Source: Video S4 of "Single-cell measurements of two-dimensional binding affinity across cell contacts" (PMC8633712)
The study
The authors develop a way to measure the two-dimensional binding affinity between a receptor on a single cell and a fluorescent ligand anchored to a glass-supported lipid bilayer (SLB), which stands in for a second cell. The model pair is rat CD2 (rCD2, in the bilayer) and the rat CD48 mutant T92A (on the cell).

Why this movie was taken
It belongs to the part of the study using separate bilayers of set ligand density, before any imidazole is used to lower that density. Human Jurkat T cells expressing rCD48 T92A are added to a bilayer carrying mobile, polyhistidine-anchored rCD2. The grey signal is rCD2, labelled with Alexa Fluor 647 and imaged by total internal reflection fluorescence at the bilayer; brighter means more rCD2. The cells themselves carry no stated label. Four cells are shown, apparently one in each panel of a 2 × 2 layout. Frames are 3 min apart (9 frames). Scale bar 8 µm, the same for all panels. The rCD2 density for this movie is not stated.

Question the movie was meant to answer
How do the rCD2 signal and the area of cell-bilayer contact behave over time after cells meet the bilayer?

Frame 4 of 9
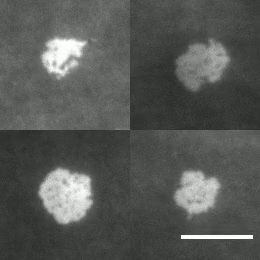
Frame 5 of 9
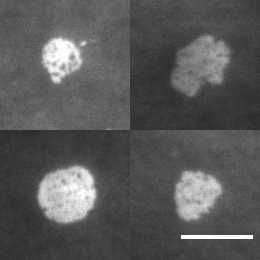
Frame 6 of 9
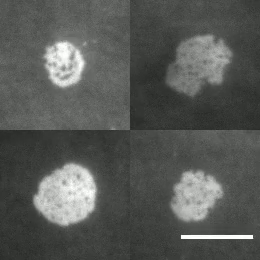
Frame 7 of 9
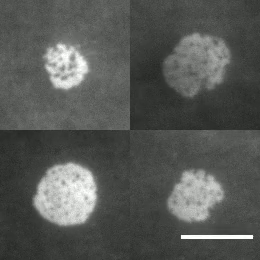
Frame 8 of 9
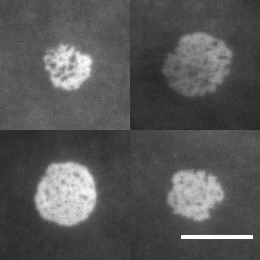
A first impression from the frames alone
Adhesion zones become perforated as they age, while newly bound margins start out continuous. Seen: the dimmest contact is almost unbroken in frame 4 but carries many small rCD2-poor holes by frames 8-9. The early-brightest contact goes from a few holes to a sieve, while its newest parts (the right-hand rim in frame 6, the leading lobe in frames 8-9) are nearly hole-free. Inference: many holes probably open inside membrane that was already bound, so they are not all leftovers trapped as the edge zipped shut. Possible causes are slow clustering of bulky glycoproteins excluded from the short rCD2-rCD48 gap, local membrane pulling by actin, or endocytic or protrusive structures. Two-dimensional affinity is computed per contact area, so hidden growth of unbound area would lower apparent bond density with age. The earlier notes treat gaps mainly as long-lived obstacles and do not consider that hole formation may depend on contact age.

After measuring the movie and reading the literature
Some adhesion patches grow holier, mostly from edges
In two of four T cells sticking to an artificial membrane, the sticky patch gained clearly more unbound pinholes over about 15 minutes; many of them began at the patch edge and then deepened and widened, and newer parts of the patch were not shown to be smoother because of their age.

In two of the four cells the rCD2 contact clearly becomes more perforated with time; in the other two the answer depends on how it is measured. The claim that young margins are smooth because they are young is not supported.

The holes themselves are real: matched-noise smooth contacts give practically none, and edge sharpness is steady from frame 4. Following a fixed set of pixels, the hole fraction rises from 0.23 to 0.40 in the early-brightest cell and from 0.08 to 0.23 in the dimmest, at three thresholds and after clipping; a threshold-free texture measure also rises, less regularly in the dimmest. In the other two cells thresholded holes rise slightly but texture falls, and one has no trend after clipping. The dimmest contact already had weak pits in frame 4.

The smooth rim is striking in one cell only. That cell moves 1.5 µm, and nearly all its young pixels lie at the front; the few old pixels at the front are also hole-free. Age and position cannot be separated there, and in the dimmest cell the two sides give opposite answers.

The inference that many holes open inside bound membrane needs narrowing. Of 74 last-frame pits, 51 trace back without a break to the edge, above the chance rate in all four cells. The excess is small with a looser search, and pits are not enriched at former outlines. The other 23, including 12 of 19 in the large smooth contact, do not trace to the edge. At 3-min sampling a gap too small to resolve would look the same, so interior opening is possible but not shown. Existing pits deepen on average in all four cells, and newly opened pixels cluster beside holes or the edge.

My reading is trapping at the edge followed by deepening, strongest in two cells, about 60% likely. Video S3, one mature contact, shows at most a slight drift, so the early rise is not repeated elsewhere.

The paper knows these regions. It calls them dynamic, gives their area as 4-7%, corrects outlines for them and suggests membrane fluctuations or trapped undulations. It does not plot them against age in the text and figures viewed. Several cited papers on similar holes were not opened, so novelty is limited to what the source omits.

The cause is untested. It needs faster imaging with CD45, actin and membrane labels, and more cells that spread without moving.

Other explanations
1. Holes mainly open de novo inside bound membrane (first reader's inference): about 20%. For: 12 of 19 BL pits, and net opening over closing in 4 of 4 cells (px: TL 132 vs 72, TR 273 vs 166, BL 70 vs 36, BR 60 vs 37). Against: edge tracing above chance in 4 of 4 cells at 1 px, and new pixels beside old holes. The 3-min interval and diffraction limit could make a small trapped gap look new. Needed and not possible here: 5-10 s sampling.
2. Front-rear position, not age, makes TL's smooth rim: more likely than age. For: leading-side old pixels are hole-free (n 22), rear holes, signal 93 in old area against 133 at the rim in frame 9. Against: too few leading old pixels to decide; in the nearly stationary TR (shift 1.5 px) fixed pixels still gain holes.
3. Noise, focus, saturation or bleaching: about 10% as the main cause in TL and TR (matched-noise null 0, edge sharpness flat, rise survives clipping). In BL and BR it cannot be excluded, since trends depend on the measure. Relative noise in the fixed pixels does rise in TL (0.054 to 0.070) and TR (0.073 to 0.083), which counts mildly for this rival.
4. Brighter surroundings raise contrast: unlikely; plateau falls or is flat from frame 4 (TL 156 to 140, TR 80 to 74, BL 174 to 172, BR 108 to 104).

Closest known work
Nearest: PMC8633712 (the source, opened). Same holes, called dynamic and possibly trapped undulations. What is left as new: the edge ancestry count and the rise with time in 2 of 4 cells.
PMC10036606 (opened, passages): Jurkat-derived cells on bilayers; its 'holes' are glycocalyx exclusion at microvillar close contacts, the inverse signal, and persist. No ageing perforation of a CD2 zone in the passages read.
PMC7859345, PMC8896763, PMC8488633, PMC11969063 (opened, passages only): same or related CD2/CD48/CD58 systems; no analysis of hole ageing in the passages read.
Refs 17, 26, 27, 32, 41, 42, which the source cites for similar regions, were not opened, so novelty beyond the source is not established.

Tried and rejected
- Holes as marks of former outlines: no enrichment in any of 4 cells.
- Age at matched edge distance: the apparent TL effect is inseparable from front-rear position.
- Trend in BL and BR: depends on the measure, so not claimed.
- 2 px edge tracing: chance rate too high (26-79%) to be decisive.
- Connected-component counts: holes merge in TL; depth peaks used instead.
- Pooled deep age curves: BR falls from 0.33 at age 1 to 0.115 at age 8, against ageing, with few young pixels and enclosed notches.

